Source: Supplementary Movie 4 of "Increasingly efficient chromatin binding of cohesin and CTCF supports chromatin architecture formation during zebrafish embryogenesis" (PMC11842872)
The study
The authors image single molecules of two chromatin-architecture proteins, cohesin (through its subunit Rad21) and CTCF, in living zebrafish embryos, and measure their binding at different developmental stages.

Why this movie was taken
It is the 24 hours post-fertilisation (hpf) example of sorting Rad21 molecules by how long they stay in place. Embryos were injected with mRNA for HaloTag-Rad21 (labelled with JF549 dye), for the nuclear membrane marker eGFP-Lap2β, and for α-bungarotoxin to stop twitching. One nucleus is shown by reflected light-sheet microscopy: left, HaloTag-Rad21; right, Lap2β, with the same overlays. Images of 11.7 ms alternate with dark times of about 0.2 s and 4 s. Track colours: green, long (survives at least two long dark times); grey, intermediate; red, short. The blue circles (probably detected spots) and dashed outline (probably the nuclear tracking region) are not explained in the caption. The clock runs from 0.00 to 42.08, apparently seconds. Scale bar 5 µm.

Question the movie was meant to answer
How long do individual Rad21 molecules stay in place in a nucleus at 24 hpf, and which binding classes do they fall into?

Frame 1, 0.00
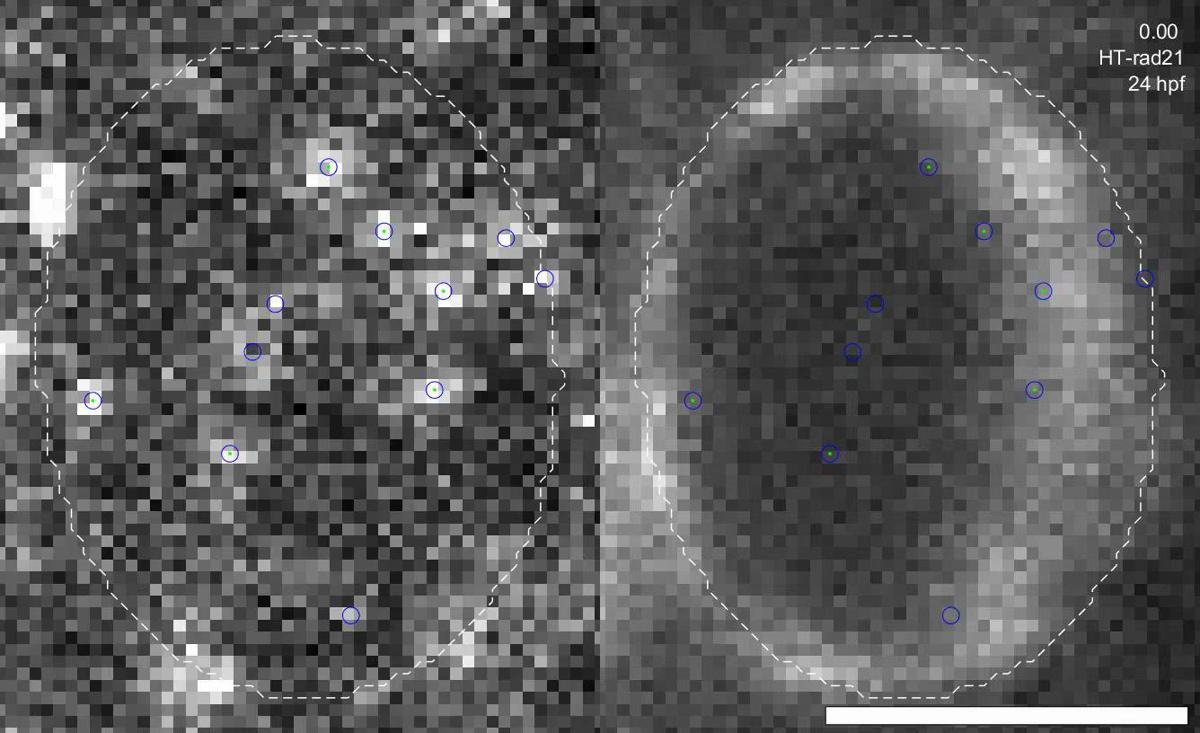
This is an interphase nucleus in a living 24 hpf embryo, with cohesin at work on its chromatin. Lap2β, an inner nuclear membrane protein, forms a largely continuous rim around a dark interior, so the envelope is intact and the cell is not in open mitosis; the broad band along one side is probably envelope cut obliquely.

Rad21 is the subunit that closes the cohesin ring. In other systems, NIPBL helps cohesin load and extrude DNA loops, CTCF can halt it, and WAPL releases it; after replication, a more stable pool holds sister chromatids together. Residence time therefore helps separate brief chromatin contacts from stable engagement. The short dark interval tests survival over fractions of a second, the long one over seconds.

Only sparse, dye-labelled Rad21 is visible. A molecule must stay nearly still during 11.7 ms to form a compact spot, while free Rad21 would mostly blur into background. Eleven detections lie in or at the edge of the nucleus, scattered without an obvious cluster. Six already carry the long-class mark, assigned from later frames, so these are probably chromatin-bound. The other five have no track mark and could be fleeting encounters, slow diffusers or noise. One frame cannot show dwell time, or distinguish loop-extruding from cohesive complexes.

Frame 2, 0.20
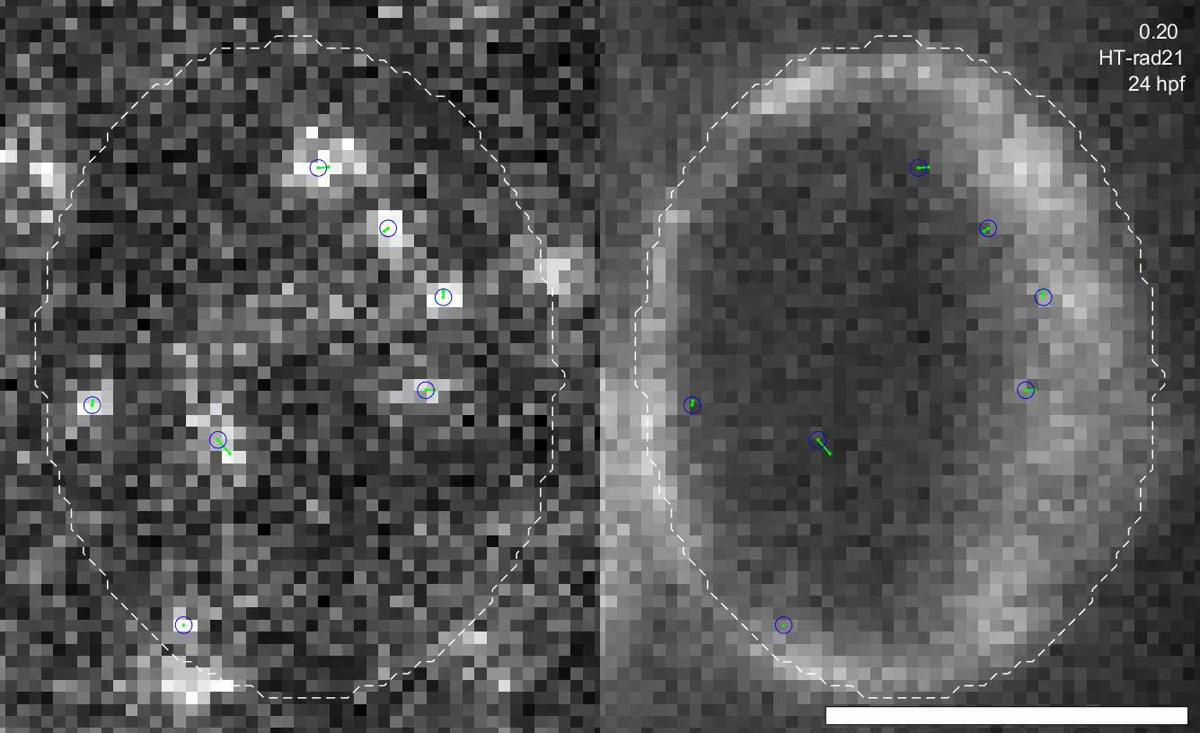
Six Rad21 molecules remain engaged across the first short dark interval, while the nucleus loses its briefer signals. The six long-class molecules reappear about 0.07–0.25 µm from their starting points. Freely diffusing protein at about 1 µm²/s would typically move close to a micrometre in 0.2 s, so this confinement supports chromatin binding.

Their steps point in different directions, arguing against simple drift of the whole nucleus. They probably combine local chromatin motion with localisation error, since most are smaller than one camera pixel. The largest step belongs to a smeared, uneven spot and may reflect a more mobile segment, a poor fit or a second molecule nearby. None of this reveals loop extrusion.

None of the five unmarked detections is found again. Four leave no clear spot, consistent with brief contacts or diffusing Rad21, although noise, bleaching or loss of focus could do the same. At the fifth, on the outer flank of the broad Lap2β band, a wide bright patch still straddles the nuclear outline about 0.2 µm away, so that signal may lie outside the chromatin rather than having let go of it. A new detection near the nuclear edge could be a fresh arrival. The Lap2β rim is unchanged.

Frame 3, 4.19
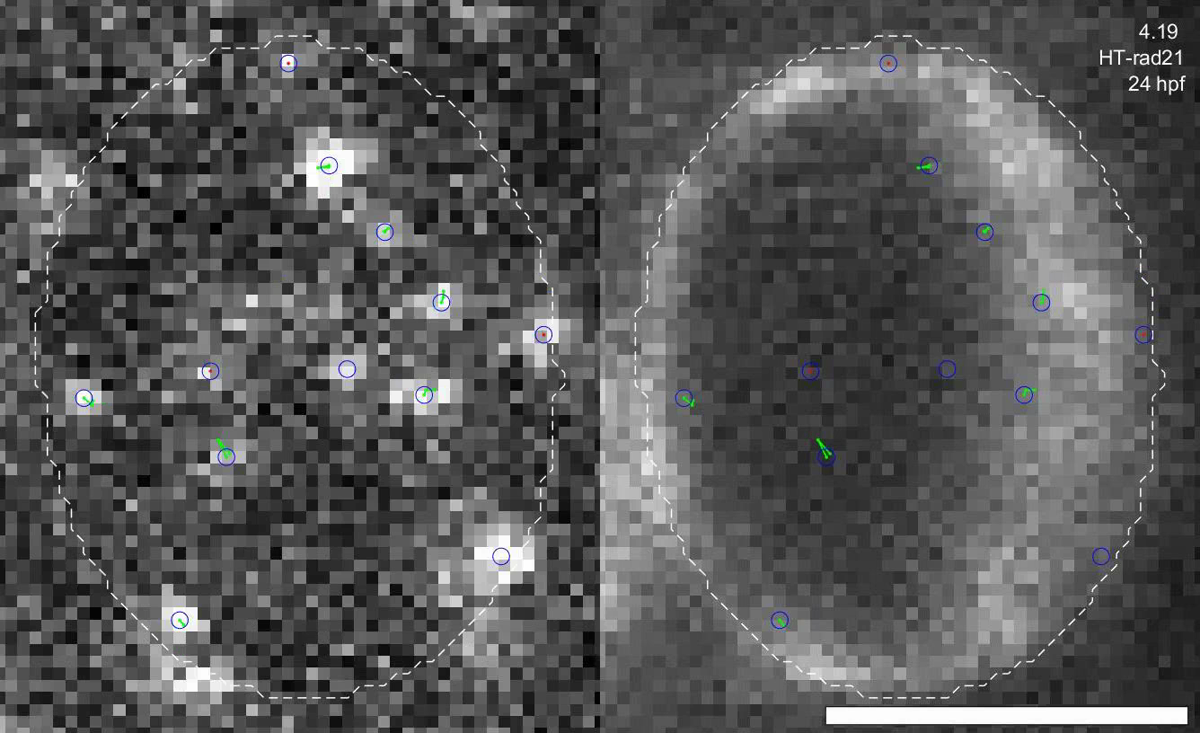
Seven Rad21 molecules remain engaged through the first long dark interval, about 4 s, strengthening the case for stable chromatin binding. They include the newcomer near the nuclear edge, now marked long-class: its 0.20 appearance may have been a new binding event or an earlier missed detection.

These molecules shift only about 0.06–0.26 µm, much as over 0.2 s, although the wait was twenty times longer. Such weak growth indicates confined motion, with localisation error probably contributing. The molecule that made the largest earlier step has returned close to its start, favouring reversible jitter or a poor fit over directed movement.

Meanwhile, five other detections appear. Three are marked short-class, but only one lies clearly inside the nucleus, where a brief chromatin contact is the natural reading. The other two sit on the outer flank of the Lap2β rim, so they may be signal at or just outside the envelope. Two are unmarked; the broad, bright one near the edge may be overlapping or out-of-focus signal. The Lap2β rim remains unchanged. Four seconds cannot separate loop-extruding from cohesive complexes, since mammalian cohesin typically stays bound for minutes or longer [PMC5446243, PMC7054000].

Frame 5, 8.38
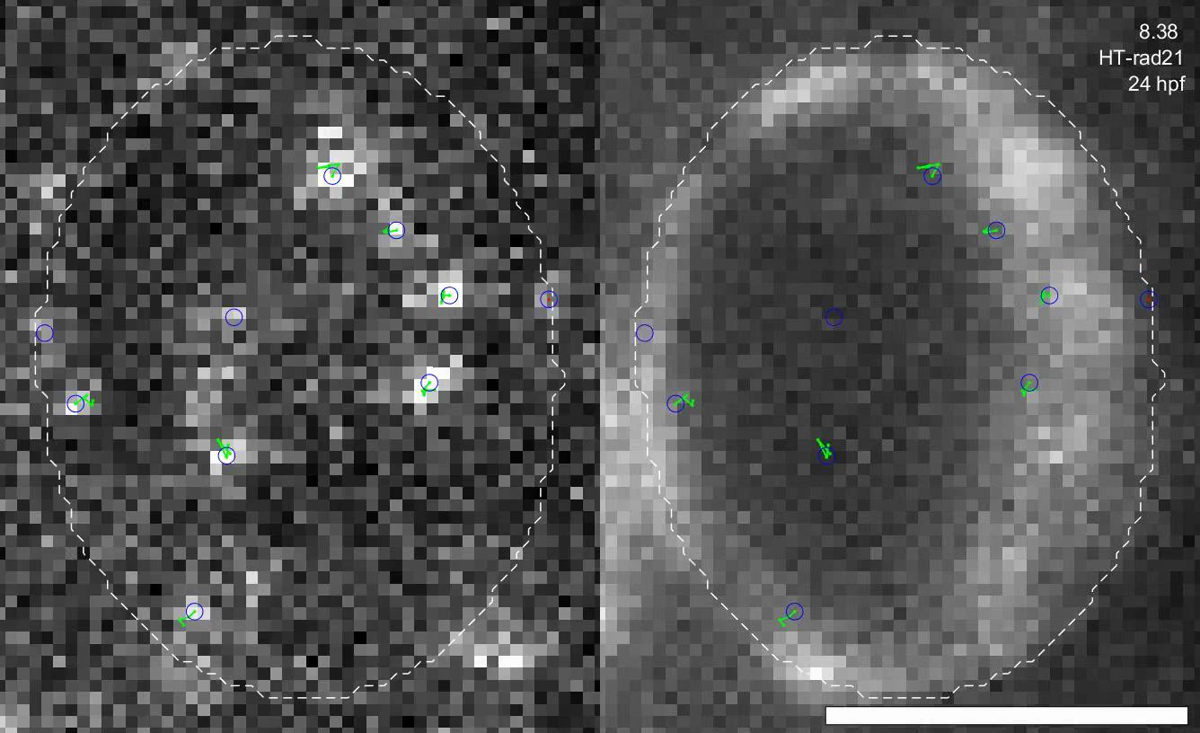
Seven cohesin molecules have now outlasted a second long dark interval, meeting the long-class criterion. Six have been followed for about 8.4 s and the seventh for about 8.2 s, so these are lower limits on residence. Each lies within about 0.25 µm of its 4.19 position, with steps in mixed directions, as expected if cohesin stays on chromatin that jiggles locally.

A briefer population is separating out. Three short-class molecules persisted across a 0.2 s gap to 4.39, but none was linked across the following 4 s. The one in the interior was probably a transient contact, perhaps failed loading or a brief association; the two on the outer flank of the Lap2β rim cannot be assigned to chromatin. Because dark periods cause no bleaching, release or movement out of focus seems likelier than dye loss, though bleaching during the last exposure remains possible. A new short-class signal, also outside the rim's brightest line and about 0.5 µm from one that vanished there, may be a fresh arrival or the same molecule displaced. The two unmarked detections at 4.19 disappeared within 0.2 s, including the broad bright one, so it was no stable complex in focus.

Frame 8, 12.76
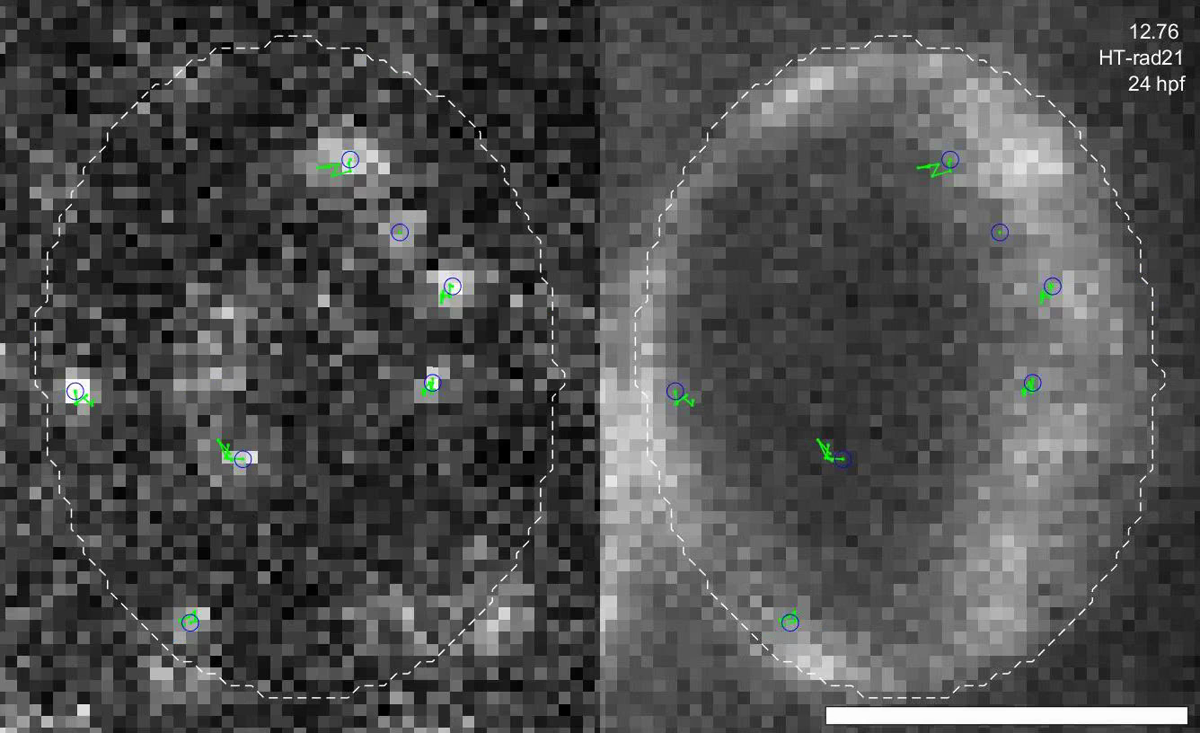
Six Rad21 molecules hold their places through a third long dark interval, extending their minimum residence to about 12.6 s and fitting stable cohesin on chromatin. Their net shifts since 8.38 are about 0.03–0.33 µm. The central molecule moves more in the last 0.2 s (about 0.2 µm) than across the preceding 4 s, again favouring local jitter or localisation error over progressive travel.

The seventh was still tracked at 8.58 but undetected at 12.57. A long-class spot without the old track now lies about 0.09 µm from its 8.38 position, though about 0.35 µm from where it was last placed at 8.58. The same molecule after blinking or a missed detection is probable, but this larger offset leaves room for another cohesin binding nearby. If it is the same one, a broken track would understate residence.

The short-class signal at the nuclear edge survived to 8.58 but not through the dark interval; it was brief, though its place outside the brightest part of the Lap2β rim leaves chromatin contact uncertain. Three unmarked detections came and went around 12.57; two lay in an interior haze that remains, perhaps out-of-focus or mobile Rad21.

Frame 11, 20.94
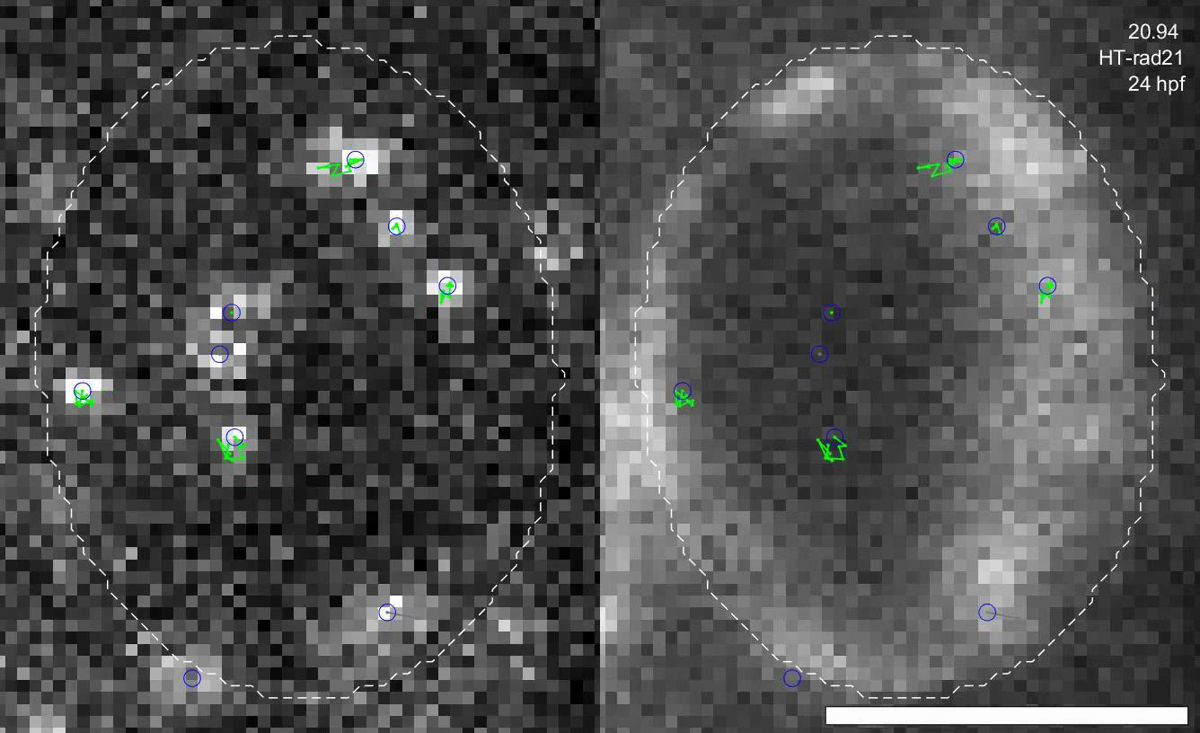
Long-lived cohesin now begins to drop out: two of the seven long-class molecules are lost, one between 12.76 and 16.75 after about 12.8 s or more, the other between 16.95 and 20.94 after at least about 16.7 s. Both disappeared across a dark interval, so release, perhaps by WAPL, or loss of focus is likelier than bleaching, though the last exposure could have bleached either dye.

Four molecules keep unbroken tracks to about 20.9 s. The fifth, on its restarted track, still sits in place, supporting the idea that its gap was a blink or missed detection. Shifts since 12.76 are about 0.1 µm, or 0.3 µm for the central molecule, still confined.

An intermediate-class signal appeared near the nuclear edge at 16.95 and survived one long interval, shifting about 0.4 µm. It lies within a broad diffuse patch, so looser binding, out-of-focus signal or mislinking are all possible. Two spots now resolve within the interior haze, one long-class and one intermediate-class. Because the haze came first, these may be bound Rad21 entering focus rather than newly loading.

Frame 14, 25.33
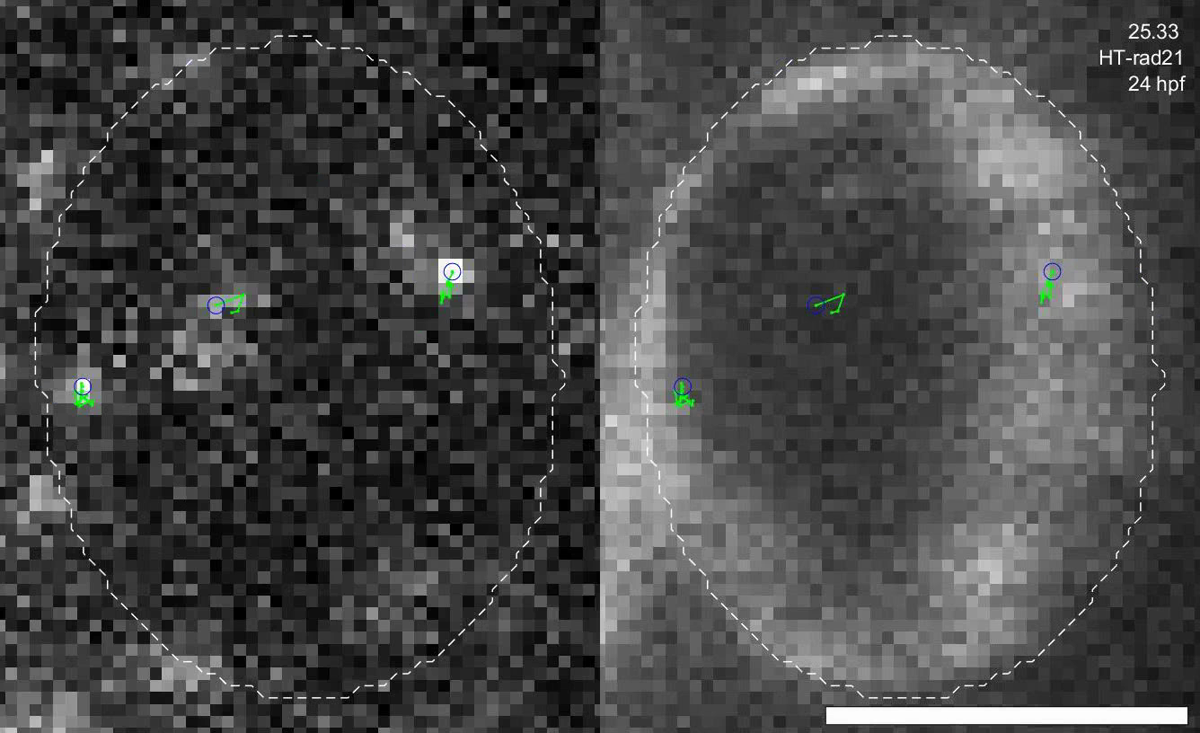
Stable cohesin stays engaged through the 4 s dark interval, then three tracks stop almost together. All five original long-class sites are still occupied at 25.13, about 25 s in, but the central molecule and two on one side go undetected 0.2 s later. One of these has not really gone: a clear spot remains at its site, so its detection was missed. At the other two the signal falls to background. Independent release should favour losses in the much longer dark gap, so bleaching during the 25.13 exposure or blinking is likelier than coordinated unloading. A focus shift is possible, though the two survivors remain sharp and only about 0.07–0.2 µm from their 20.94 positions.

The intermediate-class molecule near the nuclear edge disappeared across the dark interval after at least 4.2 s, so release or loss of focus is plausible. In the interior haze, the intermediate-class spot lasts from 20.94 to 25.13, also about 4.2 s, and is then undetected although the haze stays. Its long-class neighbour jumps about 0.4 µm in 0.2 s, so poor localisation or mislinking within the haze is likely. The Lap2β envelope remains intact.

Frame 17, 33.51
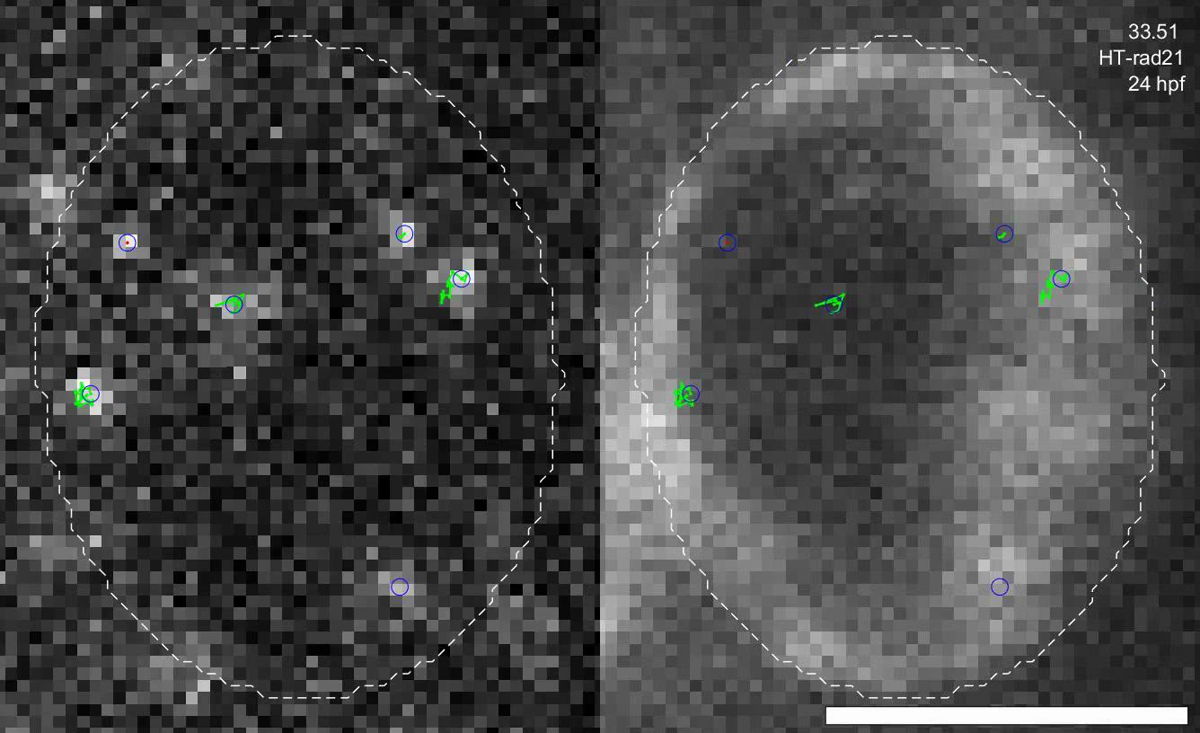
Stable cohesin still holds chromatin: the two molecules whose tracks continued at 25.33 persist through two more long dark intervals. Both have been detected in every exposure since 0.00, so their unbroken residence is at least 33.5 s. Each lies only about 0.15 µm from its 25.33 position, so confinement continues.

A new long-class track appears at 29.32 on the site where a spot had remained undetected, and stays within about 0.1 µm. This is probably the same Rad21 molecule, supporting a missed detection over unloading, though rebinding by another is possible. No long-class track has visibly resumed for the other two lost molecules, which makes bleaching or departure more likely than a brief blink.

The interior-haze molecule has returned about 0.25 µm and held there as a compact spot from 29.32 to 33.51. This favours a bound molecule, whose earlier jump was probably mislocalisation within a now fainter haze.

Short contacts continue: an unmarked detection at 29.52 did not persist, while a short-class and an unmarked one appear at 33.51.

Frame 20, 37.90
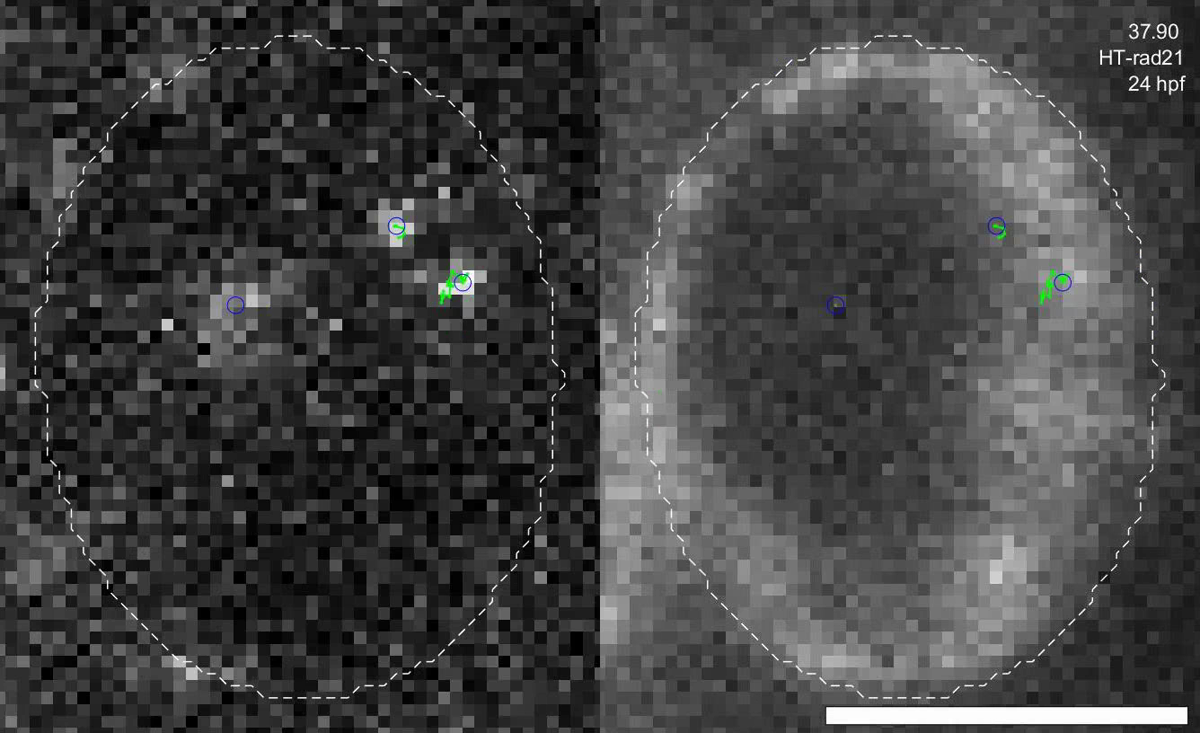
Stable cohesin keeps its hold on chromatin, but fewer labelled molecules are left to report it. Two long-class Rad21 molecules persist to 37.90, each within about 0.2 µm of its 33.51 position. One has been followed without a gap for nearly 38 s; the other's new track has lasted about 8.6 s, supporting a missed detection at 25.33.

The molecule beside the nuclear envelope stayed bright through the dark interval, then disappeared between 37.70 and 37.90. Loss in so short a gap, with signal fallen to background, suggests bleaching or blinking more than unloading, so its 37.7 s of unbroken residence is probably a lower limit.

The short-class molecule, well inside the Lap2β rim, lasted from 33.51 to 33.71 but not through the dark interval, another brief contact. The long-class track in the interior haze also ended at 33.71, yet a detection returned at 37.90 almost exactly at its 33.51 position, now carrying an intermediate-class mark. If it is the same bound Rad21, one missed detection has moved a molecule into a shorter class; the diffuse signal keeps that identity uncertain.

